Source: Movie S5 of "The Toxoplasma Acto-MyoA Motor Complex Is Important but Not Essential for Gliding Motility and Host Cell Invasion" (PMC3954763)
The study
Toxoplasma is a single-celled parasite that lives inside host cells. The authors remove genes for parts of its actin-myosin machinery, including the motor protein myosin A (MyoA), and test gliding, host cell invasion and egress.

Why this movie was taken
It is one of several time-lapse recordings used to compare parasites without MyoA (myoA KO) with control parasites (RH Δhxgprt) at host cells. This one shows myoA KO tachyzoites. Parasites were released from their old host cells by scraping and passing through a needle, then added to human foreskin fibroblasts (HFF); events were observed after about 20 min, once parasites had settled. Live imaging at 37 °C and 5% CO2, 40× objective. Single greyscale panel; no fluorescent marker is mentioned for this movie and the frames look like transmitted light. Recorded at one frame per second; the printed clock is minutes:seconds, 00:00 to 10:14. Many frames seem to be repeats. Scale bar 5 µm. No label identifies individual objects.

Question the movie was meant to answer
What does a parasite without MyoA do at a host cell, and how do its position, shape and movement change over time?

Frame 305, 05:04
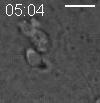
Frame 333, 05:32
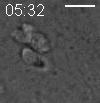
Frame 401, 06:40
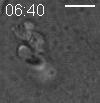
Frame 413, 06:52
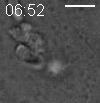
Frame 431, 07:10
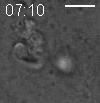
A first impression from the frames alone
Host material may be drawn slowly rearward during entry, then spring forward when entry completes. The notes record the nearest granule's shifts one interval at a time. Put together, they form a path with a reversal. The granule is nearly still from about 02:20 to 04:40. It then drifts roughly 2.5-3 µm toward the parasite's rear side between about 04:40 and 08:28, and the parasite's front drifts with it. Between 08:28 and 09:02 it moves back about 1 µm while the last pale part of the rear disappears. The drift begins about when the dark front appears. Inference: a parasite held at its apex may slowly load the host cortex, or the host may retract locally, and the tension is released when the cell is finally enclosed. That would be a mechanical record of entry without a tension probe. Main caution: at least one granule several micrometres away also seems to shift during the slow phase, so stage drift or whole-lamella movement could explain the drift. The reversal looks more local. Distances are by-eye estimates from contact sheets.

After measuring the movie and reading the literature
One host granule drifts back, then forward
In one recorded entry of a slow Toxoplasma mutant, a host granule beside the parasite's front drifted backward for minutes and then moved about one micrometre forward during the parasite's final advance, which looks more like a push by the parasite than a release of stored tension, though the cause was not tested.

This rests on one entry and one granule. The cause could not be tested: the movie has no force or cortex marker, and no second slow entry is available.

A Toxoplasma tachyzoite lacking MyoA takes minutes to enter a fibroblast. A dark host granule lies just ahead of its front. It is almost still until about 04:40, then moves 2.5 µm left and up by 08:22. It reverses at about 08:31, moving 0.90 µm forward in 30 s and then another 0.42 µm. Jitter is about 0.02 µm and no tracking jump occurs. The path is real.

The two phases have different reach. In the slow phase all eleven other tracked granules move too, by 0.5-1.6 µm, ten of them leftward, with less motion farther away (Spearman -0.72, n=12). About half of the near granule's drift is therefore shared. The field does not converge on the parasite. I infer host retraction or flow, perhaps with a one-way pull.

The reversal is local. Of twelve granules only the near one moves clearly forward (6.0 px), with F at 1.9 px. Background to the right is still; a patch below the parasite shifts forward by about 0.15 µm. Stage drift is excluded for the reversal.

At the same moment the whole parasite advances about 1.9 µm toward the granule. Onsets agree within a few seconds and the parasite is about twice as fast. The gap closes, then holds while both continue. The motion is steady, not a decaying snap. Granule J, beside the parasite, drifted 1.6 µm but does not reverse. I therefore favour a push over release of stored tension.

Evidence against a push: contact is not seen, and F and the patch below reverse slightly without lying ahead of the front. F also makes a comparable excursion at 529-567, so such moves are not unique. Free parasites touched the rear near the onset, but the advance continued after they withdrew.

In the control, a faint host patch ahead of the parasite moves forward, with no backward phase; the fast mutant entry has no usable granule.

The source paper describes stop-and-go entry and prints stills either side of the reversal, but the text read does not mention it. Earlier-known behaviour covers most of this: MyoA-deficient parasites are pushed backward a few micrometres, then move forward as host ruffles wrap them (PMC5101828). What remains new is one unlabelled host granule path. Labelled cortex or traction measurements in several slow entries would separate push from release.

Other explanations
1. Elastic or viscoelastic release of a loaded cortex (the first reader's idea), about 0.15-0.2. For: drift and reversal are both largest near the parasite; timing matches disappearance of the pale rear; about 0.9 of 2.5 µm is recovered by 541 and 1.3 µm by 569; F and the patch below reverse weakly. Against: no fast decaying jump; the parasite outruns the material it would recoil with; J drifted but did not reverse; J's leftward drift shows that the slow field did not converge on the entry site; a second spot later moves the opposite way.

2. A host ruffle or protrusion closing at the rear drives parasite and cytoplasm forward, about 0.15. Published for MyoA-deficient entry (PMC5101828). It would change the source of the push, and cannot be seen here without a membrane or actin marker.

3. A free parasite bumping the rear, about 0.05. For: bright parasites lie at the rear around 511-521. Against: rear and front keep moving during 525-533, after the visitor has withdrawn, and the rear nearly stalls at renewed contact, 539-543.

4. Independent transport of this granule, about 0.1. For: F makes a comparable excursion at 529-567. Against: onset within seconds of the parasite's advance and motion in its direction.

5. Stage drift or refocusing, below 0.02 for the reversal: right-side background is still.

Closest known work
Nearest: PMC5101828 (opened in passages), MyoA-deficient Toxoplasma entry. Same: once host ruffles emerged, tachyzoites were "typically pushed backward a few micrometers", suggesting a force beneath the contact point; wrapping went with forward displacement into the cell, after which protrusions withdrew; in failed entries a host membrane tube stretched, moved the parasite and retracted. Differs: membrane, actin and parasite were followed with markers; in the passages read no host granule serves as a displacement probe and no release at closure is measured. What is left as new: one unlabelled granule path, in one event, showing host material itself going back and then forward.

PMC4316648 (opened in passages): junction anchored to the host cortex; states that no direct evidence for traction exerted at the junction had been shown for Plasmodium or Toxoplasma. No granule displacement in the passages read.

PMC7340009 (opened for keywords): general entry review; nothing on host displacement in what was returned.

PMC6893294 (abstract opening only): traction at the junction and F-actin. Searches for vacuole closure by twisting and for traction force microscopy of entry returned no match.

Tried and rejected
- Early trackers (loose seed; LoG seed) locked onto wrong features for the late granule path; re-seeded and rechecked by eye.
- A first impression that the front moved 8-10 s before the granule was not upheld: hinge fits give near-simultaneous onsets.
- The second granule was dropped as a probe; its identity is lost at 513-517.
- Dense matching close to the parasite was not used as host motion, because the parasite's halo dominates it.
- M's apparent 5 px forward move at 261-295 is a tracking jump; F's at 529-567 may be real and is reported as evidence against uniqueness.
- The S4 right-hand granule track jumps and was not used; the S3 patch is faint and near the parasite halo.

